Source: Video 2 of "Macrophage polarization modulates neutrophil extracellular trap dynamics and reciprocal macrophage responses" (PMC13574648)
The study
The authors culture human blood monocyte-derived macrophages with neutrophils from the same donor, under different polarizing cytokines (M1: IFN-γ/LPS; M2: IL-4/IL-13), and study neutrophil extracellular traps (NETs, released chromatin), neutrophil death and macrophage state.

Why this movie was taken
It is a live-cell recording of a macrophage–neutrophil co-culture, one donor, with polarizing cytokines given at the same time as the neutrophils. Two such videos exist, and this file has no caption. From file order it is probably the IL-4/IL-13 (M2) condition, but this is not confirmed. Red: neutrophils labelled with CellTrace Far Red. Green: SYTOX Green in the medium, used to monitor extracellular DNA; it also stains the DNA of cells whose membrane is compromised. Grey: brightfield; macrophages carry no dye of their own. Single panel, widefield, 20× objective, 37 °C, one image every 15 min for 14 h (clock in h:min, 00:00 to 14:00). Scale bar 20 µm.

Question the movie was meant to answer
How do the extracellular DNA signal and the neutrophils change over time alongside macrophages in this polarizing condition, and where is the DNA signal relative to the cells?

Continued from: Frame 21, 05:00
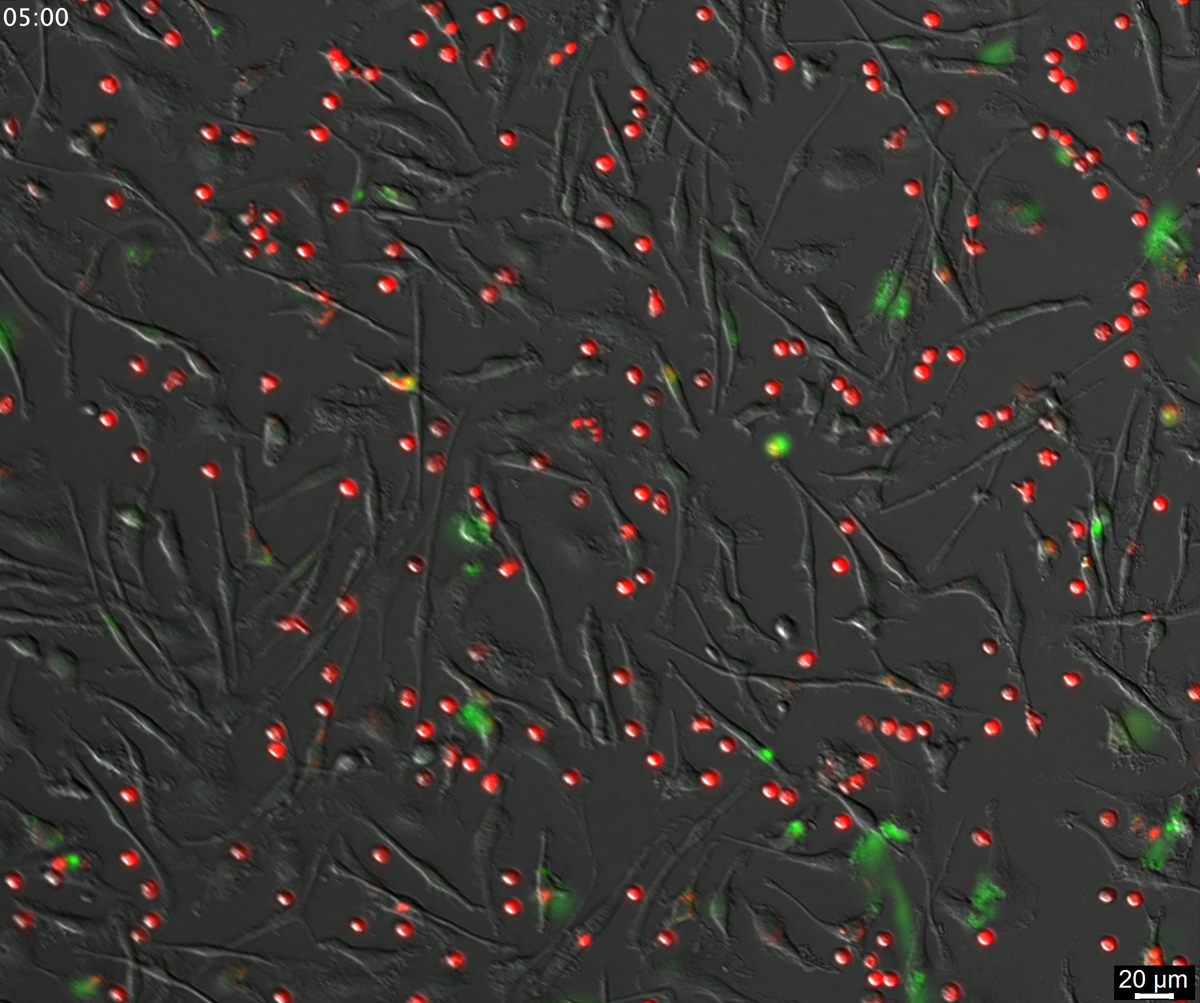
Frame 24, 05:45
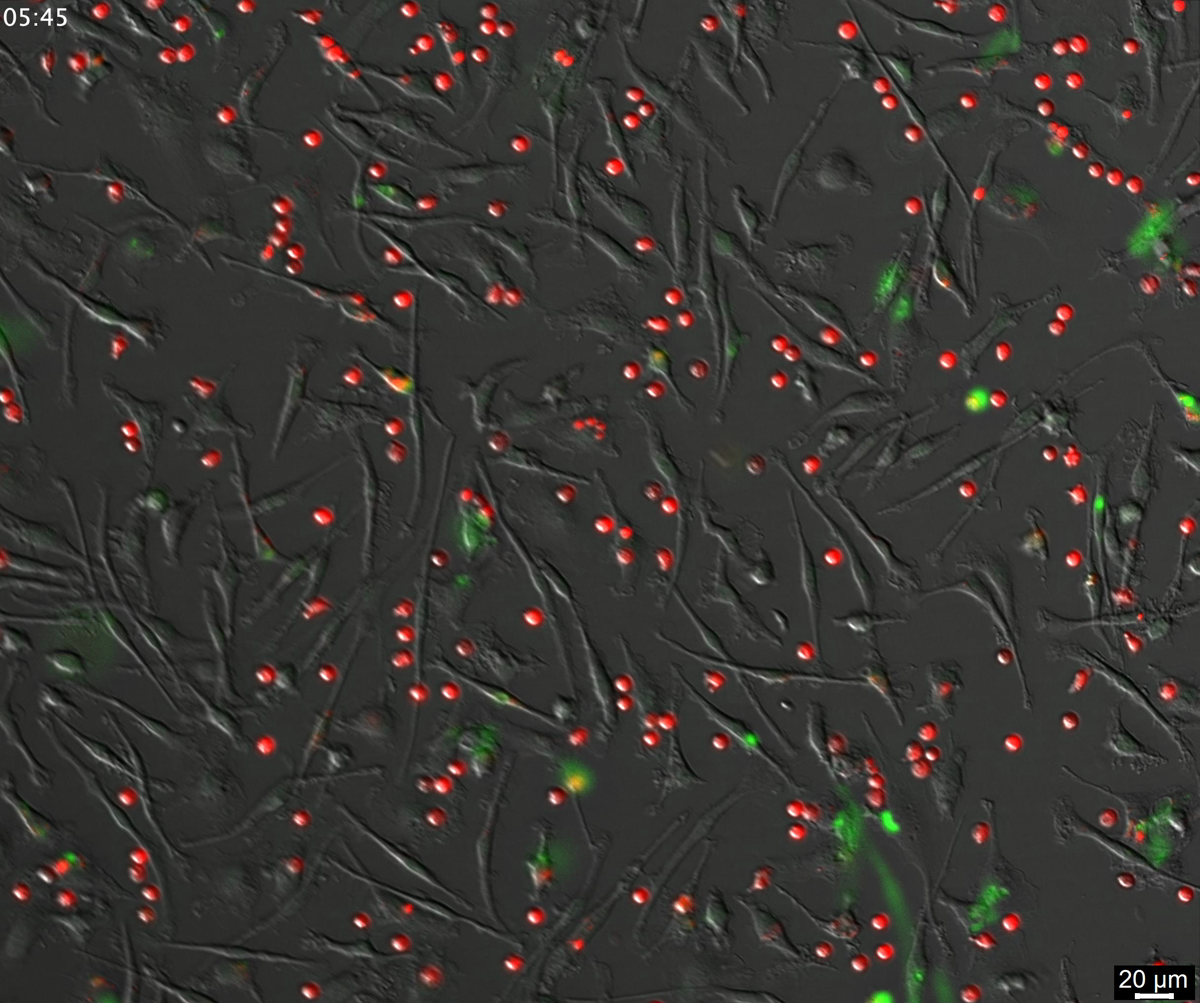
Held and drifting corpses part company. At the right, a doubly labelled neutrophil reaches a macrophage by 05:00 and by 05:15 lies on its process as bright DNA beside labelled protein. Over the next 30 min the material flattens into the spindle's outline, with CellTrace specks separating from the DNA, and SYTOX falls by about 40%. Engulfment with early digestion fits best. At upper left, the macrophage that took up a corpse crawls about 35 µm and carries its CellTrace remnant along, as expected of ingested material.

The doubly labelled body adrift right of centre instead moves about 30–40 µm between successive frames, over 100 µm in all. It blurs midway and is compact and bright again by 05:45, so its halo came from height above the focal plane, not chromatin release. Passing over a group of macrophages did not end in capture. An intact neutrophil lies against it at 05:45.

Left of centre, the DNA patch dims and becomes granular beside its macrophages. Just to its right, a new doubly labelled body appears at 05:30 beside a macrophage process. A CellTrace-positive, SYTOX-negative neutrophil lay about 20 µm away at 05:15, so local rupture is possible, but so is arrival.

The beaded remnant still excludes SYTOX. The long lower band is thinner and breaking up, with neutrophils gathering beside it, and most neutrophils remain intact.

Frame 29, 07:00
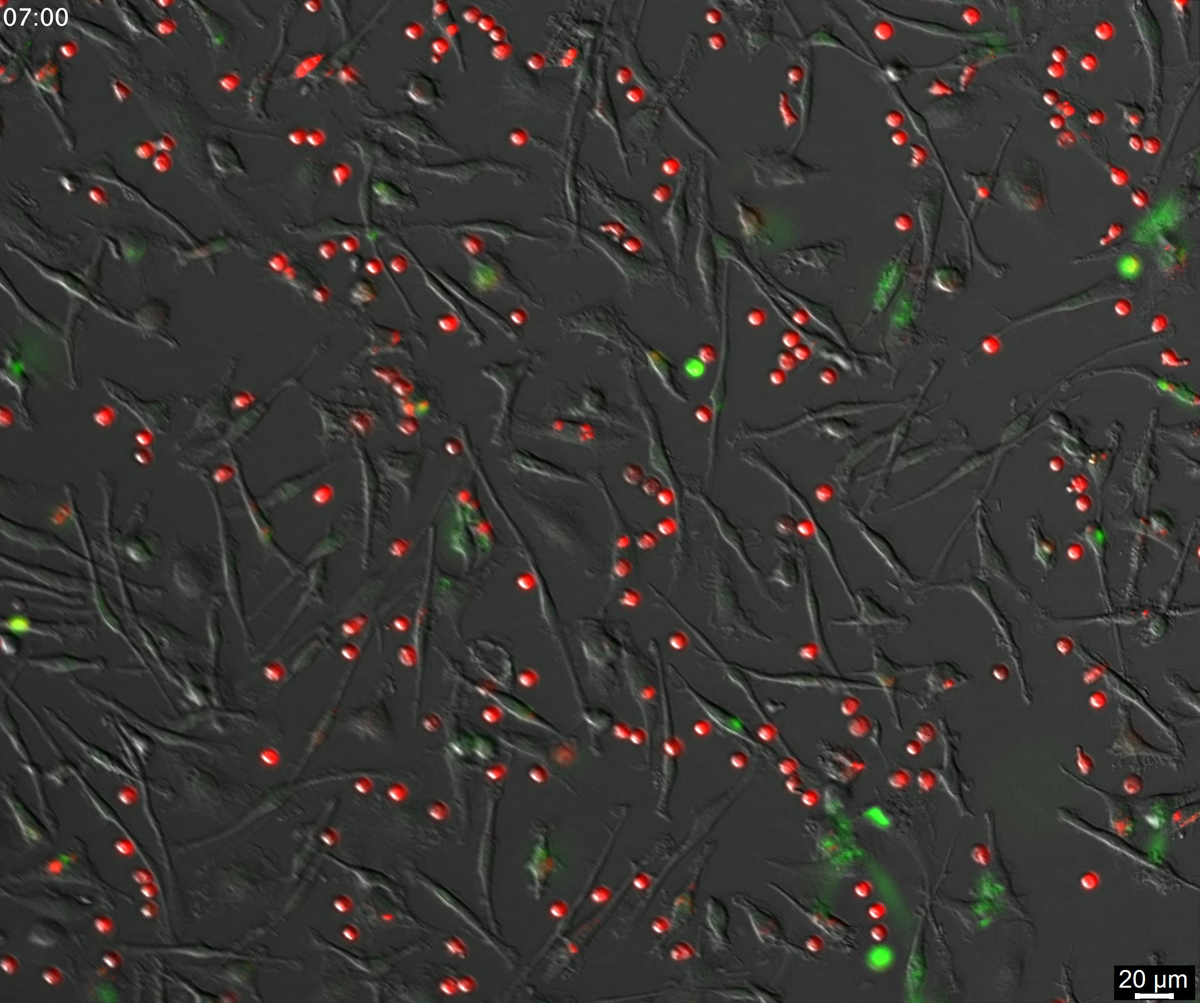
The contrast between held and free corpses is now sharp. Left of centre, the doubly labelled neutrophil that appeared at 05:30 stays at its macrophage process and loses over 90% of its SYTOX in 90 min, while about three quarters of its CellTrace remains. The free corpse right of centre, over the same time, stays as bright as before. Bleaching would dim both, so the loss belongs to macrophage contact. Digestion by macrophage nucleases, outside cells or after uptake, fits best; quenching in an acidic compartment could add to it.

Anchored masses fade as well. The granular DNA patch beside that neutrophil shrinks to faint signal over rounded, textured cells, probably macrophages; the large central deposit keeps about a quarter of its early SYTOX, and the lower band thins. Here dispersal may contribute.

The free corpse keeps drifting, with intact neutrophils against it in several frames, and reaches the edge of the DNA deposit at right; adhesion there is unproven. Another bright corpse has moved in from the lower edge since 06:15 and keeps company with a row of three intact neutrophils. A compact SYTOX body appears near the centre at 06:45 and stays put. With little CellTrace, it is more likely a settled old corpse than a neutrophil that ruptured here.

The beaded remnant still excludes SYTOX, as do most neutrophils.

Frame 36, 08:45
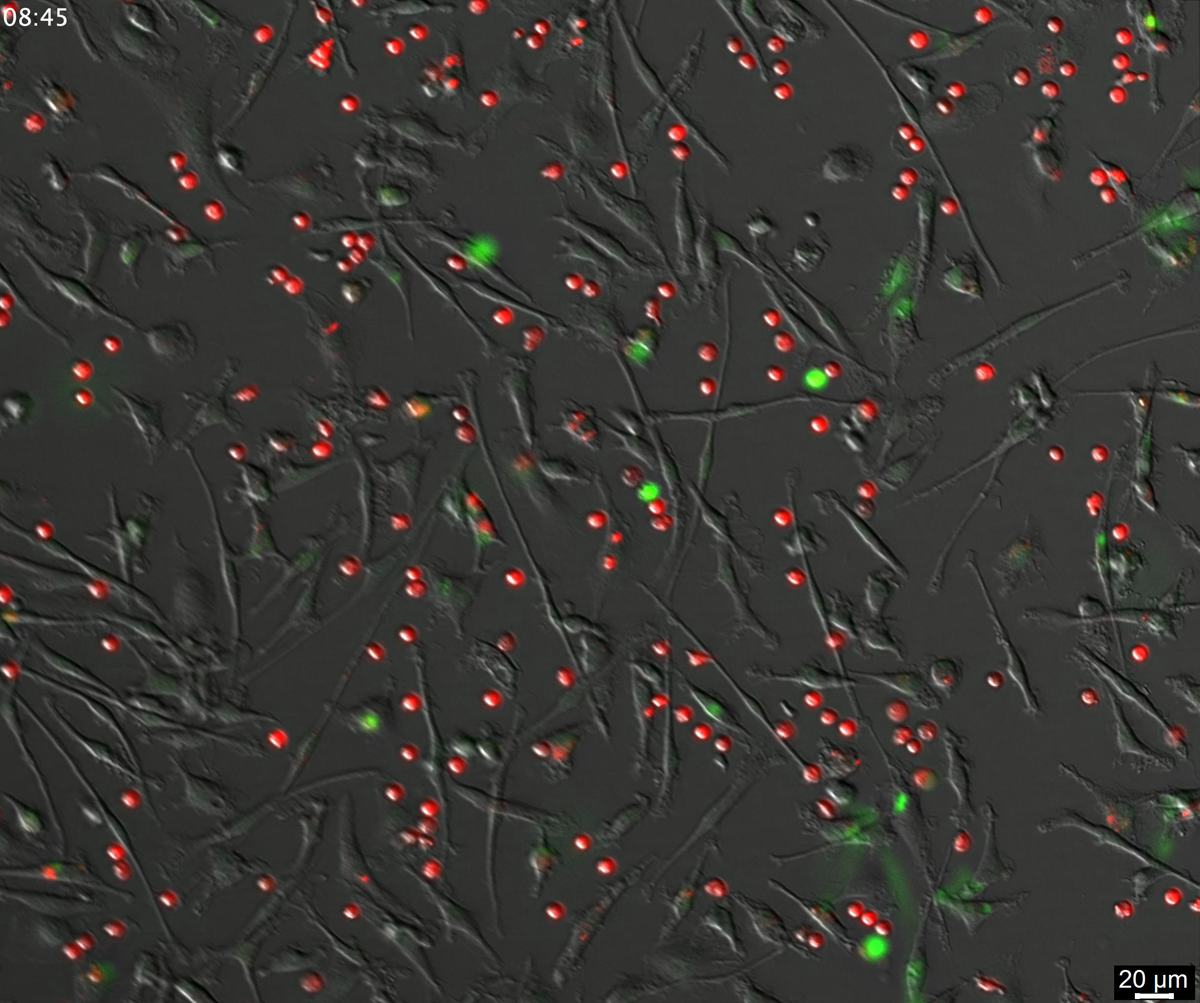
Macrophages are capturing and breaking down neutrophil corpses one at a time. The SYTOX body near the centre, which I had called settled, keeps its brightness until 07:45. It is found at 08:00 against a CellTrace-containing macrophage tip that lay about 20 µm away, and it then becomes hazy and loses almost half its SYTOX by 08:45. Capture with DNA degradation fits. Nearby, the beaded remnant breaks into smaller CellTrace specks inside a cell that rounds up and stays SYTOX-negative, favouring phagosomal digestion over free apoptotic fragments.

Just below, one of two CellTrace-dim neutrophils in a small cluster is replaced at 08:30, in exactly the same place, by a compact SYTOX body, which is still compact now. Late membrane failure without chromatin spreading is the best reading, so this is probably a death in place.

The free corpse left the right-hand deposit and was gone by 08:00, so that DNA did not hold it. The corpse beside the three intact neutrophils near the lower edge, untouched by macrophages, is as bright as when it arrived. The lower deposit fades further, while DNA at lower right now overlies a star-shaped macrophage. New bright bodies show that corpses still accumulate locally, yet most neutrophils exclude SYTOX.

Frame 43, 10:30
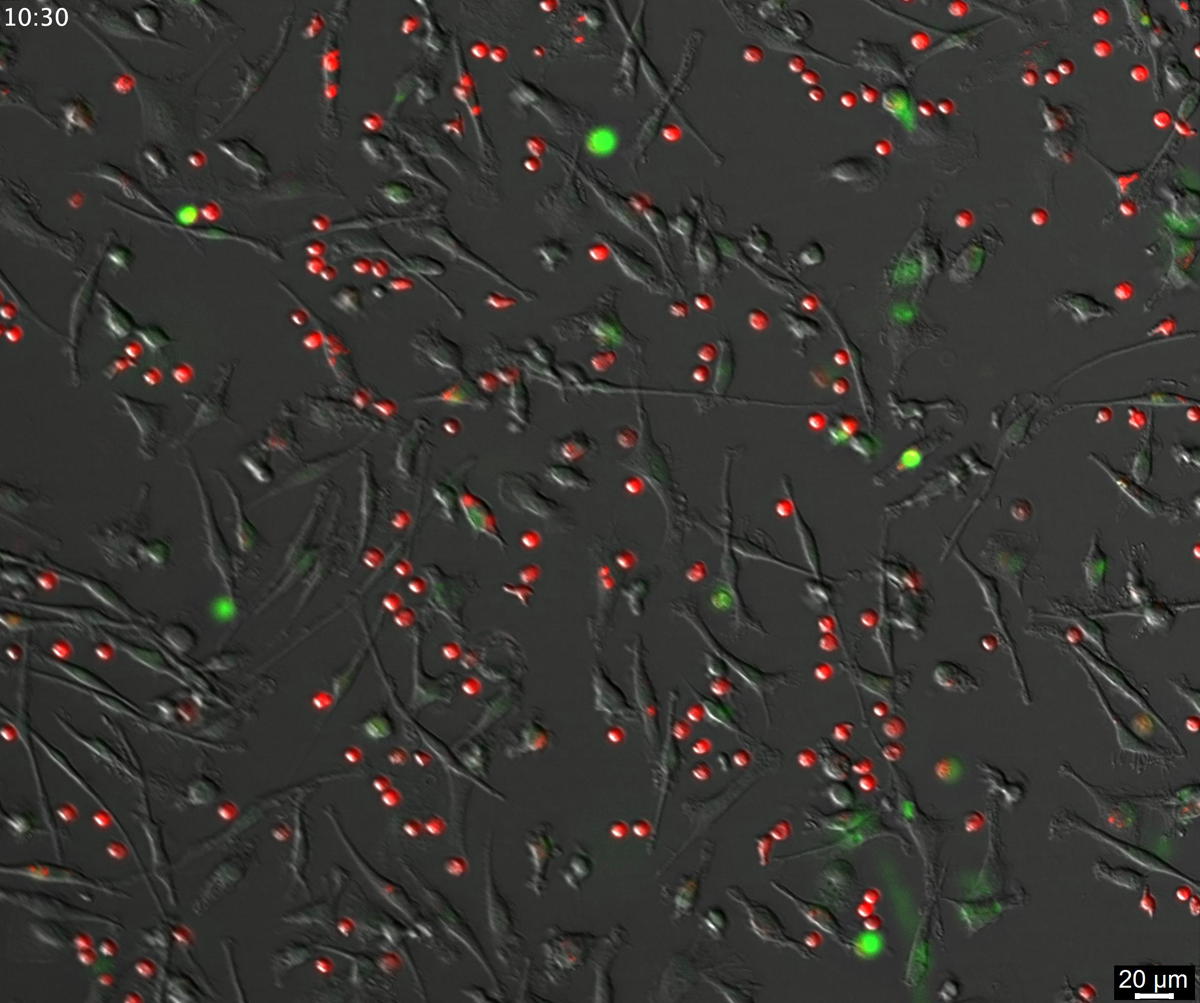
Macrophages keep taking hold of loose corpses, and held DNA keeps losing SYTOX. Right of centre, a bright corpse present at 08:45 is on a macrophage at a long spindle's end by 09:00, as a mass with both labels. Its SYTOX falls to about a third by 10:30 while CellTrace stays, and part of the DNA passes to a neighbouring macrophage. At upper right, a compact SYTOX body arrives by 09:15 and keeps its brightness beside a spindle; from 10:15 it becomes irregular and now trails over a textured macrophage, consistent with capture and pulling of sticky chromatin.

The presumed late-death neutrophil near the centre stays bright until 09:30. By 10:00 a dimmer body lies about 45 µm away, and now a faint SYTOX ring sits at a macrophage's end. If this is the same corpse, uptake with DNA digestion fits. The older DNA at the CellTrace-containing macrophage tip also fades.

Near the top, a spindle carries three CellTrace-bright, SYTOX-negative beads along its body, probably neutrophil material engulfed with membranes sealed. The upper SYTOX body alternates between hazy and compact, then drifts about 90 µm, so its haze reflects height rather than NET release. Another corpse entering from the left slows near a macrophage tip, but attachment is unproven.

New doubly labelled bodies appear at upper left and right of centre. Most neutrophils still exclude SYTOX.

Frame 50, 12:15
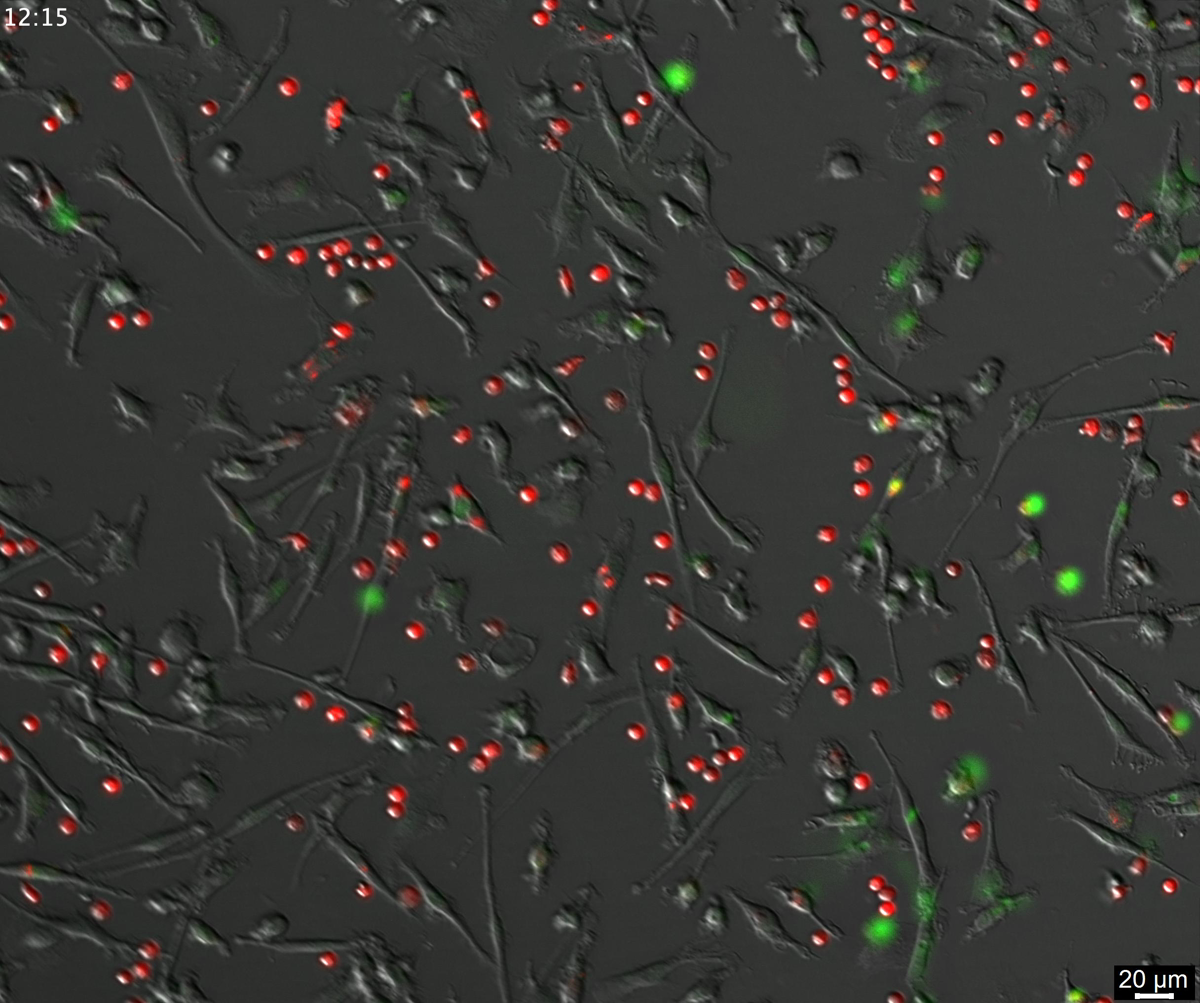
Macrophages share and carry off exposed DNA, and two neutrophil deaths are caught nearly in place. At lower right, a CellTrace-bearing neutrophil with a dim SYTOX halo, present since about 08:45, stays put between 10:30 and 10:45 while SYTOX jumps more than fourfold as a macrophage process touches it. The macrophage then rounds up within DNA about 20 µm wide. At right, a SYTOX-negative neutrophil at 11:15 becomes doubly labelled at 11:30, and a bright SYTOX body lies beside that place at 11:45. Lytic death fits both; NET release is possible for the first. The second then joins another corpse drifting at right.

At upper right, the trailing DNA is stretched between two macrophages at 10:45, then fades on both, to about a third by 12:15. Near the centre right, a DNA haze that appears on a macrophage group at 10:45 is drawn into strands and pieces on several cells. The upper-left body stays with its macrophage as that cell crawls some 70 µm by 12:00, and its DNA dims by half. The ring at the macrophage's end near the centre shrinks to a fading doubly labelled spot.

Contact does not guarantee capture: the corpse near the left macrophage tip turns hazy by 11:30, then travels about 60 µm to another spindle. DNA in the lower deposit now lies along a macrophage spindle. Most neutrophils exclude SYTOX.

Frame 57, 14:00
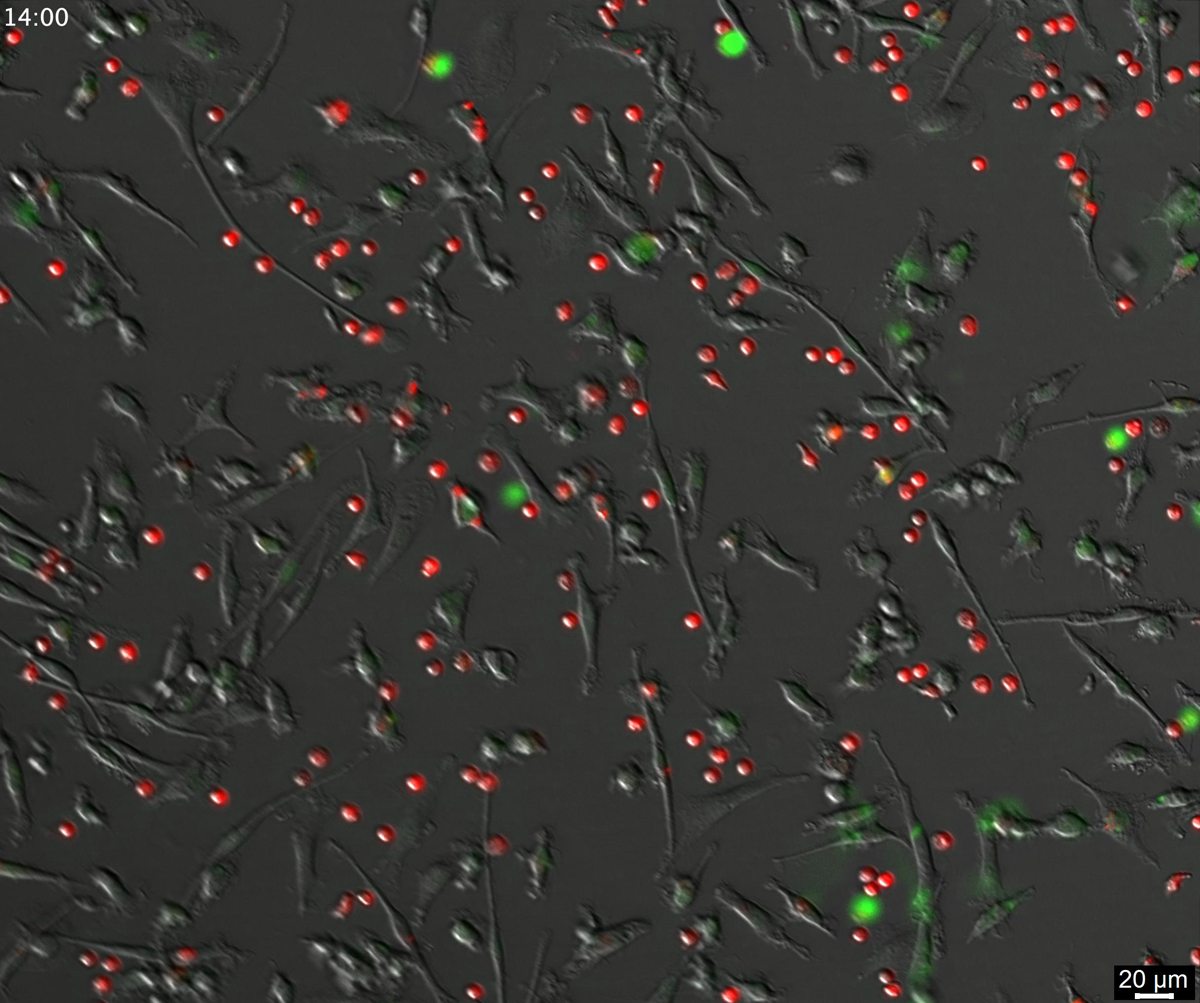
Macrophages keep holding, moving and dimming exposed DNA, and the recording ends without a wave of neutrophil lysis or NET release. The small doubly labelled remnant near the right-hand macrophage group shifts back and forth with that group and is now dimmer, which fits attachment with DNA digestion. The lower-right rupture material becomes irregular DNA along neighbouring macrophage processes, probably sticky chromatin being pulled out. The upper-left DNA patch falls to about a quarter of its peak as it rides on its macrophages. Many macrophage bodies, nearly unlabelled at the start, now carry a faint SYTOX-channel signal; remnants of ingested DNA, slow dye uptake or autofluorescence could cause it.

Loose corpses fare differently. One leaves its left-hand spindle and travels about 95 µm, slowing beside a central macrophage, so that second hold failed too. Another moves about 50 µm and stays beside a process and several neutrophils from 13:00. A third passes a macrophage and reaches the right edge. The corpse near the lower edge, free among three intact neutrophils for almost 8 h, is as bright as at 06:15. New hazy SYTOX over a rounded macrophage at upper centre could be capture or just overlap.

Most neutrophils still exclude SYTOX, but only about two thirds of the starting number remain in view. Exposed DNA stays sparse, supplied by leaky corpses and very probably removed by macrophages. Nothing here credits either outcome to IL-4/IL-13.

